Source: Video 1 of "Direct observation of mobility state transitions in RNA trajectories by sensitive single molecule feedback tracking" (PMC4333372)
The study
The authors built a light sheet microscope with an active feedback loop. A cylindrical lens makes the spot shape depend on depth (astigmatism); software reads each camera image, estimates the particle's x, y and z, and moves a piezo stage to refocus. It is later used on lipids in vesicles and RNA particles in insect salivary gland nuclei.

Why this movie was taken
A technical test at high frame rate. No cells are present: one fluorescent particle (bead) is in aqueous buffer. Top: raw camera image (white = fluorescence), field 10.56 µm wide, overlaid with real-time tracking information (box, circle) and trajectory. Right: z scale in µm with a black marker, probably the stage or focal position. Bottom: 3D trajectory plot, axes in µm; the red dot is probably the current position. Line and box colours are not explained. Recorded at 892.5 Hz, displayed at 50 Hz; the printed counter is apparently in ms (2800 to 3833.76).

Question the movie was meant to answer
How does the particle move in three dimensions, and how do the tracking overlay and z marker behave as it moves?

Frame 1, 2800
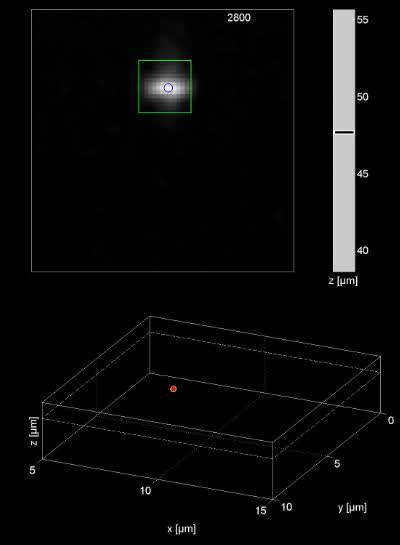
A single fluorescent bead is suspended in buffer, with no cells, motors or membranes to push or confine it. Collisions with water molecules should therefore drive its motion as Brownian diffusion in all three dimensions, unless flow or a nearby surface interferes. Such a bead soon wanders out of a thin focal layer, so the instrument has to follow it. The cylindrical lens encodes depth in the shape of the bead's image, the software estimates its position, and a piezo stage brings it back toward focus. At 892.5 Hz, each image gives the bead only about 1.1 ms to move. The test is whether this loop can keep up with free diffusion, as it must later for lipids in vesicles and RNA particles in nuclei.

At clock 2800 the bead is detected and apparently locked: the circle sits on its intensity peak inside a box about 2 µm wide, with no comparable particle nearby to confuse the software. Its image is stretched sideways, so it probably lies to one side of the depth where the spot would be round; without a calibration, I can't say which side. The z marker reads about 47.7 µm, probably the stage or focal position. The 3D plot holds one point and no path, so the motion itself is still untested.

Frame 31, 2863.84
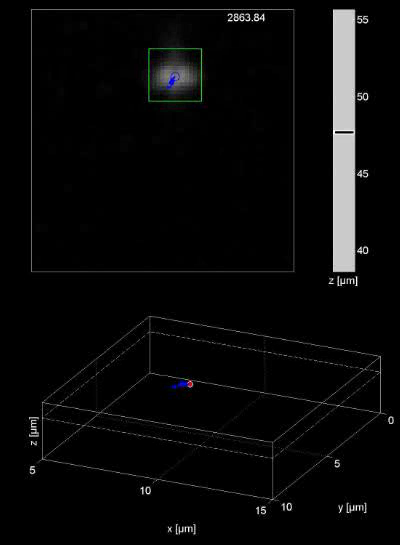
The bead is now moving, and its short, irregular path fits free diffusion: it kinks and doubles back rather than gliding steadily. Its net shift of about 0.5 µm in the image plane over 64 ms would alone suggest a diffusion coefficient near 1 µm²/s. The growth of its squared displacement over shorter times gives less, about 0.3–0.5 µm²/s. On so short a path both are order-of-magnitude guesses, plausible for a bead of roughly micrometre size in water. Weak drift could still contribute to the net direction.

The bead has probably moved in depth too. Within about 10 ms its image became rounder and slightly brighter. It then faded to about half that brightness, broadened, and by about 2860 was again stretched sideways nearly as much as at the start. The bead may have approached the depth where its spot is round and then moved away, or it may be leaving the brightest part of the light sheet. The z marker dips by only about 0.15 µm and returns to near 47.7 µm, so axial feedback has barely been tested. Laterally, box and circle followed the bead without losing it.

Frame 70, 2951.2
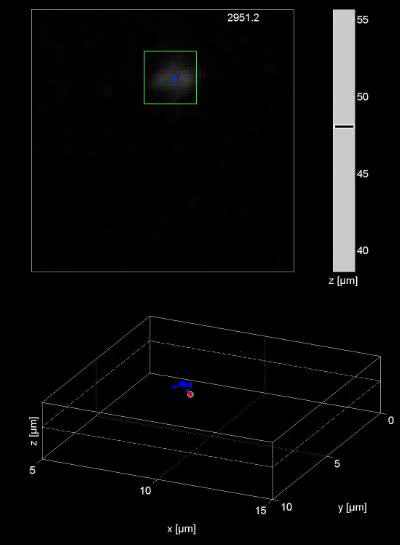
The bead has probably diffused along the optical axis faster than the loop could recentre it, giving the first real axial test. It first became brighter and rounder until about clock 2897, then fell to less than half that brightness by 2909 and about a quarter by 2920. The circle and image trail are missing from 2902 to 2947, about 45 ms, so the software probably rejected fits to such weak light. The box stays on the bead, but its outline switches briefly to a second state near 2924 and 2929, when the bead is faintest, probably marking failed detection. The z marker meanwhile climbs from about 47.55 to 48.0 µm, so the depth readout keeps changing even without a drawn fit. By 2951 the fit has returned with a fresh, short trail.

The recovered point is clearly displaced in the 3D plot but barely shifted laterally, consistent with a mainly axial step. A few tenths of a micrometre in 87 ms is plausible for the diffusion guessed earlier. The bead is still faint and stretched sideways, so focus is not fully restored; a position off the light-sheet centre may also contribute.

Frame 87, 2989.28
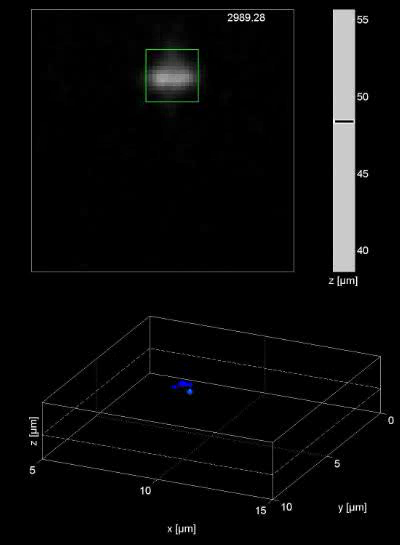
The bead's image is regaining focus, probably because the stage and the bead's own diffusion together brought it back toward the focal region. The z marker dips slightly to about 47.9 µm, then rises to 48.4 µm in about 30 ms, its fastest climb so far. The bead stays faint until about clock 2971, then brightens steadily as its light gathers into a narrow sideways streak. That shape suggests it is near one astigmatic line focus, still short of the round-spot depth. At a few tenths of a µm²/s, a bead would move only about 0.2 µm axially in this time, so a catch-up by the loop probably adds to diffusion if the marker reports the stage. A return toward the brighter part of the light sheet could also help.

Laterally the bead shifts by only about 0.2 µm and the box holds it. The fit is still intermittent: the circle is drawn briefly until about 2967, only a thin trail remains to about 2982, and nothing is drawn now despite the stronger signal. Weak light alone, my earlier explanation for lost fits, is therefore insufficient; a spot too elongated for accepted calibration may also be rejected.

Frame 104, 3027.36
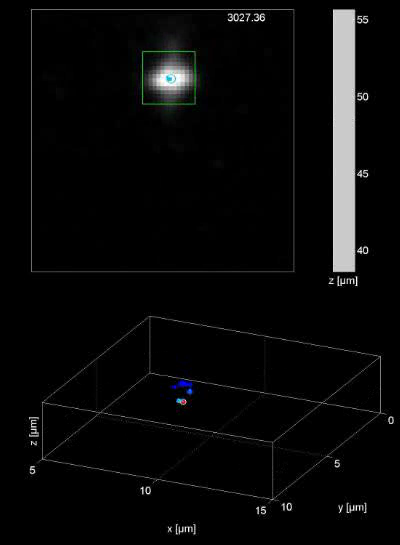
The bead is probably settling back toward the depth where its image is round, and the software has regained a steady lock. Its light gathers throughout the interval, roughly doubling at its peak, with the sideways streak shortening but not yet becoming round. The z marker meanwhile stays within about 0.1 µm of 48.4 µm while it is visible. With no further large shift in the reading, the bead's own diffusion or a return to brighter light-sheet illumination probably finishes a recovery that began during the preceding climb; unresolved small stage moves could still contribute.

The circle reappears by about 2994 while the spot is still clearly elongated, so elongation alone does not prevent a fit; brightness and shape may act together. The bead shifts laterally by only 0.1–0.2 µm, yet the new points form a separate cluster in the 3D plot, consistent with a mainly axial displacement during the gap. The z marker and the plot's dashed depth guides are both absent at 3027, for a single frame. With the bead bright and fitted, this is probably a missing readout, not a stage jump.

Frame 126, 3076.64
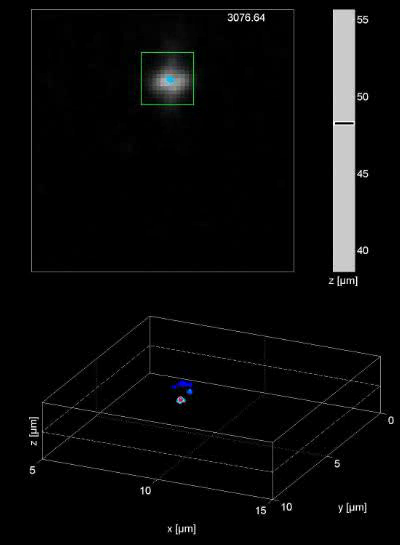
The bead is probably moving in depth again, through the round-spot depth, with only a modest change in the depth reading. Its image stays bright and stretched sideways until about clock 3043, becomes round while still bright at 3052, then dims and broadens by 3061 and is near its faintest now. The z marker, back after its missing readout, slides from about 48.5 to 48.25 µm as the spot rounds, a small shift compared with the earlier climb. The dimming afterwards could mean defocus or a position off the light-sheet centre. Earlier the bead was bright when round, so shape and brightness need not change together.

The bead's net lateral shift is under 0.1 µm in 49 ms, and its new plot points pile onto the latest cluster. With several quiet intervals now, a diffusion coefficient of a few tenths of a µm²/s fits better than 1, with chance or early drift explaining the first excursion. The box holds the bead and its compact trail never clears, so the fit has probably held since the lock returned near 2994.

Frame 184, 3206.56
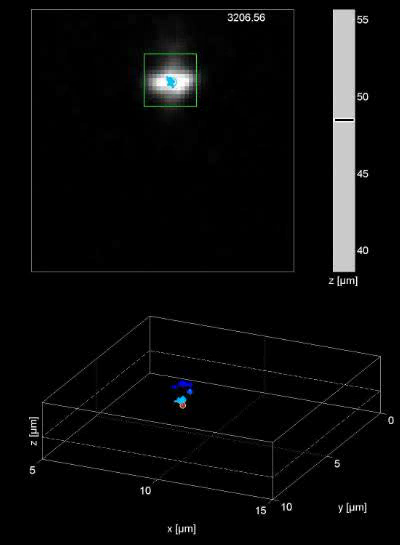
The bead makes a lateral excursion and comes back, so its small net shift hides ordinary diffusion. Between about clock 3112 and 3133 it moves roughly 0.25 µm to one side, then returns by about 3160. Its net displacement over 130 ms is only about 0.1 µm, but its step-by-step motion still suggests about 0.3 µm²/s, much as before. A random walk produces such a return by chance, without a tether or a surface.

The bead probably moves along the optical axis again late in the interval. The z marker stays mostly near 48.2–48.35 µm until about 3186, then climbs to about 48.5 µm by 3206. The newest plot point shifts in depth with it. The depth guides follow the marker exactly, so they show the same reading and give no independent proof.

The bead brightens to its strongest level of this interval, so refocusing or a return toward the sheet centre is likely. Its image remains stretched sideways, so it is still off the round-spot depth. It was rounder and brighter at 3119, then dim and elongated by 3146. The trail grows without clearing, so the lock holds.

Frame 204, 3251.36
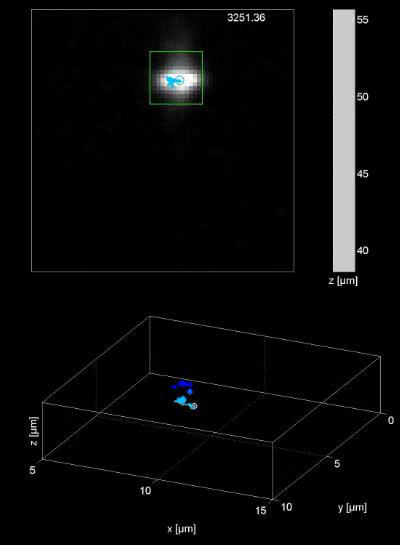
The bead has resumed clear lateral wandering, probably through ordinary Brownian motion after a run of small net steps. It moves about 0.3 µm sideways in 45 ms, mostly by clock 3236, then steps partly back by 3245 and out again by 3251. Stepping out, back and out again suits random collisions better than steady flow. A shift this size suggests roughly 0.5 µm²/s, close to my lowered guess.

Axial motion is smaller: the z marker rises slightly to about 48.6 µm by 3229–3236, then falls to about 48.4 µm at 3245 as the bead's image shortens. The 3D point moves out and partly back, mainly as its lateral motion requires. The bead stays bright and the circle and box follow it. The marker, depth guides and filled position dot vanish together at 3251, as the marker and guides did at 3027, again suggesting a missing readout rather than a lost bead.

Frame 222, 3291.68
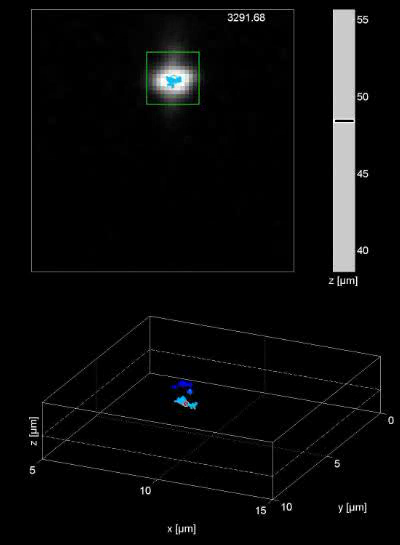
The bead has probably wandered back over its own recent path, as a random walk often does without anything pulling it. It jogs briefly by about 0.1 µm across its earlier direction at clock 3258 and reverses by 3265. It then stays near the far end of its excursion until about 3272, before returning roughly 0.2 µm toward the older trail by 3292. The net shift suggests a few tenths of a µm²/s, in line with the lowered guess. This reversal further weakens steady flow as an explanation.

The bead probably also moves slightly toward the round-spot depth: its image shortens sideways, mainly late in the interval, and stays bright. The z marker holds near 48.4 µm, so the bead's own diffusion, rather than a visible stage move, probably explains this; stage steps below the scale's resolution remain possible. Box and circle follow each turn. The marker and depth guides return at 3258 at nearly the same level, supporting a missing readout at 3251.

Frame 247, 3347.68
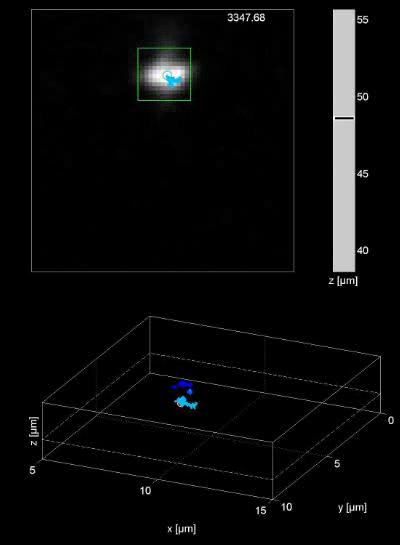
The bead probably stays within a small patch by chance, then diffuses out quickly, as a Brownian path made of uneven steps can. Until about clock 3339 it jitters back and forth by roughly 0.1 µm over its existing trail. By 3348 it has moved some 0.2–0.3 µm beyond that trail, obliquely to its earlier direction. Over the full 56 ms this still suggests a few tenths of a µm²/s, but a step that long in about 9 ms is more than typical. A rare run of collisions, brief flow or extra position error from a stretched spot could contribute.

The bead probably also shifts in depth, because its image lengthens sideways in the final interval, away from the round shape. The z marker and depth guides move together, mostly late, from about 48.4 to 48.6 µm. The feedback is therefore probably correcting, though the bead is not yet recentred axially. Laterally, box and circle keep up.

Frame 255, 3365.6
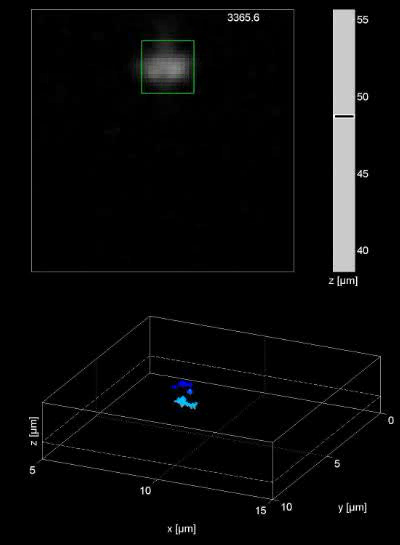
The bead has probably diffused out of the sharp focal region faster than the loop could refocus it, much like the loss near clock 2909. Its image stays bright at 3350, then dims and broadens from 3354 until it is a faint patch, still stretched sideways. The z marker creeps up only about 0.1 µm, to roughly 48.7 µm, so the axial correction is small. The circle and image trail vanish by 3357, while the bead is still moderately bright, which again suggests that spot shape and brightness together decide whether a fit is accepted. This ends a track that had run unbroken for about 360 ms, since 2994. The bead may also have left the light sheet's centre.

Laterally, the bead and its box shift about 0.3 µm, mostly in the first 9 ms, then nearly stop. The box remains centred on it, so coarse lateral following probably survives the failed depth fit. The step is fast, like the one just before 3348, but a random walk includes occasional large steps. The squared displacements over the whole lock still suggest only about 0.4 µm²/s; brief flow or a defocus-related image shift could contribute here.

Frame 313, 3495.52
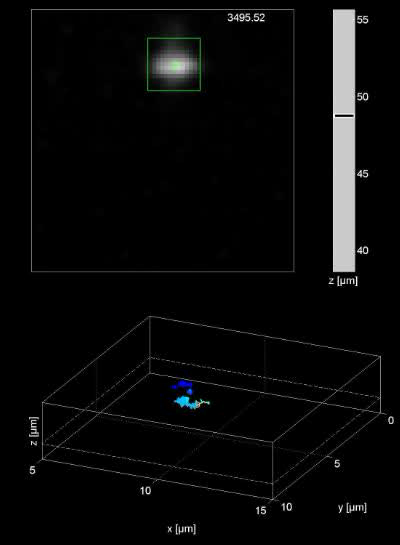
The bead keeps diffusing while its image only slowly regains focus, and the software can hold a fit just in short pieces. A new trail appears at about clock 3372 and lasts to 3401, is missing from 3404 to 3450, returns briefly at 3453–3464, and starts again near 3476. Each return begins a fresh segment rather than extending the old one. The fit is absent near 3441 although the bead is brighter than at 3388, when it was fitted, so dimness alone cannot explain the losses.

Laterally the bead moves about 0.2–0.3 µm, nearly pauses until 3401, then travels about 0.65 µm mainly in one direction by 3455, most of it before 3430. It then turns back by roughly 0.35 µm by 3482. The squared displacements here suggest about 0.8 µm²/s, above the earlier few tenths. The reversal argues against steady flow. During the fast move, with no fit drawn, the box lags the bead by up to about 0.3 µm near 3419–3424 and then catches up.

The bead is faintest again near 3422, brightens by about 3435, and by 3475–3495 its image is a sideways streak, still off the round-spot depth. The z marker stays within about 0.1 µm of 48.7 µm, so the bead's own axial diffusion, or a return to brighter illumination, probably restores the light.

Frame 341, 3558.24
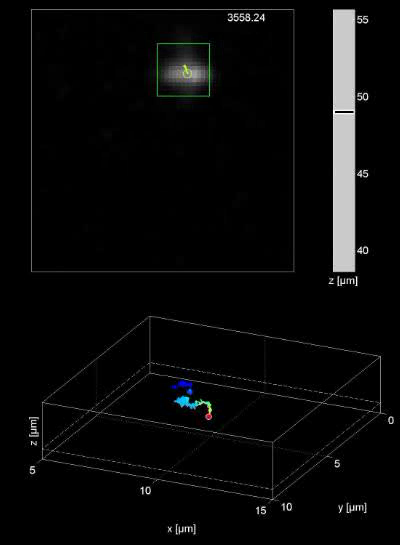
The bead has probably continued its random walk in all three dimensions, with its depth reading rising steadily. At about clock 3507 its image is slightly brighter and rounder, as if it neared the round-spot depth. It then dims and stretches sideways again, so the bead probably moved back toward one line focus or off the brightest part of the sheet. The z marker climbs from about 48.7 to 49.0 µm, mostly after 3516. The newest plot points shift in depth with it, by more than lateral motion alone explains; the depth guides repeat the marker's reading. Either the stage is following slowly or the reading includes the bead's own axial motion; the stretched image shows that the bead is not recentred.

Laterally the bead steps out by about 3516, turns by 3538, pauses, then moves roughly 0.2 µm by 3558. The net 0.45 µm in 63 ms suggests just under 1 µm²/s, consistent with my last estimate. The box follows each turn. The old trail is cleared at about 3536 and a new one starts with a circle at 3538, so the fit was dropped for only a few milliseconds, despite the dim, stretched spot.

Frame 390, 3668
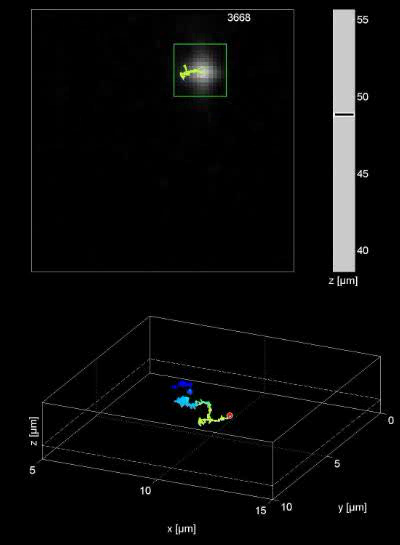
The bead is still diffusing, and its depth reading reverses as its image passes from stretched to round. While the image is stretched sideways, the z marker rises from about 49.0 to nearly 49.3 µm by clock 3594. It stays near 49.2 µm until about 3630 while the image becomes rounder. It then drops to 48.85 µm by 3668, when the spot is slightly taller than wide. The bead stays dim until about 3657 and brightens only at the end. Earlier rises also tended to come with sideways stretching, and some falls with rounding. A loop that chases depth error would give this pairing, but the spot's shape tends to change a few milliseconds after the marker, not before it. The marker may therefore report the bead's estimated depth, with the stretch showing what the stage has not yet followed.

Laterally the bead wanders within about 0.35 µm until about 3603, then moves roughly 0.9 µm in nearly one direction. The net shift in 110 ms suggests about 0.9 µm²/s; so straight a run could be chance or brief flow. The trail grows without resetting even while the bead is dim, so the lock probably holds, although the circle is hard to see now.

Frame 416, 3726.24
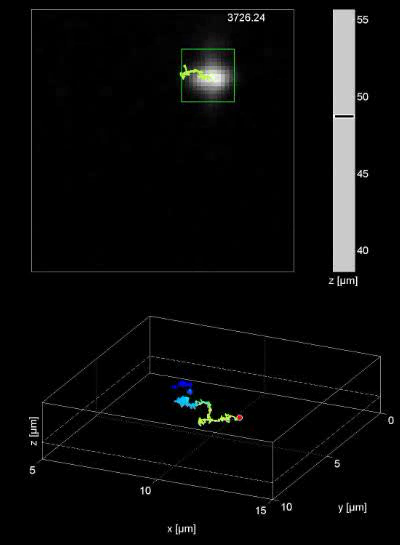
The bead is still diffusing in open buffer, and its depth reading makes small moves in both directions while it stays near focus. Laterally the bead first steps back only about 0.15 µm by clock 3677–3690 while slipping about 0.25 µm at right angles, then resumes its earlier direction by roughly 0.5 µm. The straight run before 3668 is thus interrupted but not undone, so weak flow remains possible. The net shift of about 0.4 µm in 58 ms suggests 0.7 µm²/s.

Axially, the bead's image stretches sideways by about 3690 as the z marker rises from about 48.8 to 49.0 µm. The image is round by 3708 and the marker has dropped to about 48.75 µm, where it stays. This repeats the pairing of stretching with rises and rounding with falls. The marker again moves first: it is already rising at 3681, before the stretch peaks. That order suits a marker that includes the bead's own axial motion, with the loop catching up within about 10 ms. The bead then brightens with little further change in the reading, so it is probably closer to focus or to the sheet centre. The box stays on the bead and the trail grows without resetting.

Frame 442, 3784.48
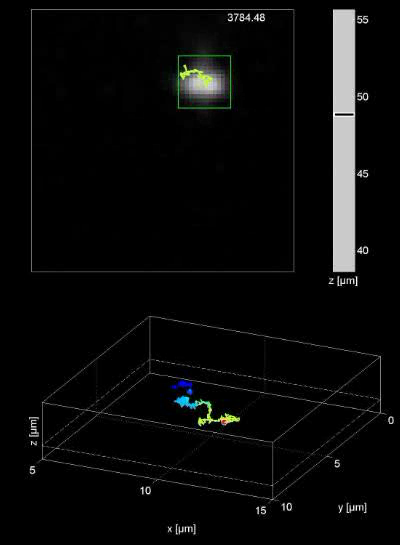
The bead has probably turned back by free diffusion, running beside its recent path while its depth reading flickers by small amounts. Laterally it retreats by about 0.25 µm in short, uneven steps and slips about 0.2 µm sideways, so its trail thickens into a patch rather than extending. The net shift of roughly 0.3–0.4 µm in 58 ms suggests about 0.5 µm²/s, within the scatter of earlier estimates, and this turn argues against flow that is steady and strong.

Axially, the bead's image is bright and compact at clocks 3746 and 3776, where the z marker dips, but broader near 3762 and dimmer and broader at 3784, where the marker is higher, ending near 48.85 µm. This repeats the pairing of stretching with higher readings, though it cannot show that spot shape drives the correction. The steps are about 0.1 µm, roughly what axial diffusion would produce in 10 ms, although slight overshoot by the loop or reading noise could also make the marker alternate. The trail does not reset, so the lock probably holds.

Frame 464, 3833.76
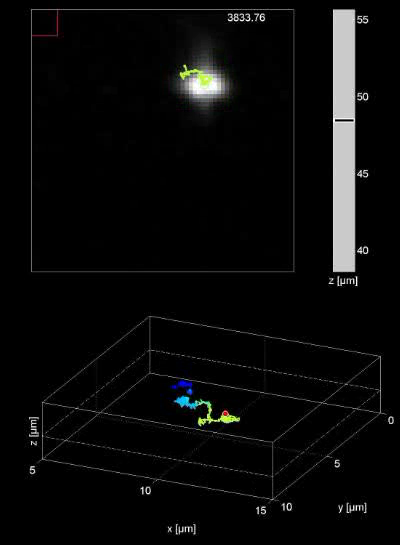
The bead keeps diffusing, but the software has probably dropped or ended its track. The box still holds the bead at clock 3829, yet by 3832 it sits empty in the image corner. Its outline has switched to the second state seen briefly near 2924 and 2929, when the bead was faintest, so the software is probably reporting no detection. The bead's light is bright and still concentrated, so fading or escape is unlikely. A rejected detection is possible, but since the recording ends here, a deliberate stop is equally plausible.

Laterally the bead jitters by about 0.2 µm and returns nearly to its starting place, thickening its trail. By chance, such a quiet stretch still fits a diffusion coefficient of about 0.5 µm²/s.

Axially, the z marker falls from about 48.8 to 48.5 µm, almost all after 3820, when the bead's image is compact and bright. The plotted point and depth guides rise as the marker falls, so the plot's depth axis runs downward. The image is slightly stretched sideways again in the last frame, while the reading is still falling, so shape and marker do not change in step.

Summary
A single bead in buffer has no motor or membrane to move it, so water collisions probably drive its random walk. The astigmatic lens turns its depth into spot shape, and the software uses that to follow it and correct focus. From clock 2800 to about 3350 the bead wandered within about 0.6 µm. Fits were lost from 2902 to 2947, when the bead fell to about a quarter of its brightness, and again until 2994. An unbroken track of about 360 ms followed, to 3354. After short fits between 3372 and 3534, the last track held from 3538 to 3829. The box stayed on or close to the bead through the gaps, lagging by up to 0.3 µm near 3420. From about 3400 the bead travelled farther, turning at times. The z marker climbed from 47.7 to nearly 49.3 µm by about 3594, then fell to 48.5 µm. At the end the bead lay about 1.5 µm laterally from its start and was still bright, but the box had jumped empty to the image corner, through either a lost detection or a deliberate stop.

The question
The movie answers this partly. The bead moves irregularly in all three dimensions, and its mean squared displacement grows in proportion to time from 2 to about 100 ms, as Brownian diffusion predicts, at about 0.5 µm²/s. A review credits this light-sheet method with following diffusion up to 9.4 µm²/s [PMC6695621], so this bead should be well within reach. The depth reading fluctuates at about 0.3–0.4 µm²/s, so the motion is probably similar in all directions. One scale is uncertain: lateral moves in the 3D plot are about 1.5 times those in the image at its stated width, which would double the lateral value.

The box follows the bead until the end, while circle and trail drop out when spot shape and brightness are unfavourable (2902–2947, 3357, 3404–3450). The z marker tends to rise when the spot is stretched sideways and fall when it is round. However, spot shape follows the marker by about 5–7 ms instead of leading it, and the plotted depth matches the marker to about 0.05 µm. The marker may therefore report the bead's estimated depth, not the stage alone. A working loop would fit, but stage motion itself is not separately shown.

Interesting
First, the bead seems less mobile early on: about 0.3 µm²/s in the first half against 0.6 in the second. Simulated walks with one diffusion coefficient differ this much in under 1% of cases. A transient surface effect or later flow could explain it; I am moderately confident of the difference, not of a cause. Step analysis of many beads, near and far from the glass, would test it.

Second, between about 3400 and 3726 the bead moves about 1.8 µm along one lateral direction despite small reversals. Simulated walks do this in about 4% of cases, and the drift over the whole movie is not significant. Weak flow or heating convection would bias diffusion estimates in nuclei. I have low confidence; tracking several beads together, at different laser powers, would reveal shared drift.

Third, fits fail in clusters and brightness varies with depth. If fast or axially mobile particles are lost more often, measured RNA or lipid mobility would be biased toward slow particles. I am moderately confident about the clustering, much less about the bias. Simulated tracks, and beads of several known sizes, would test it.

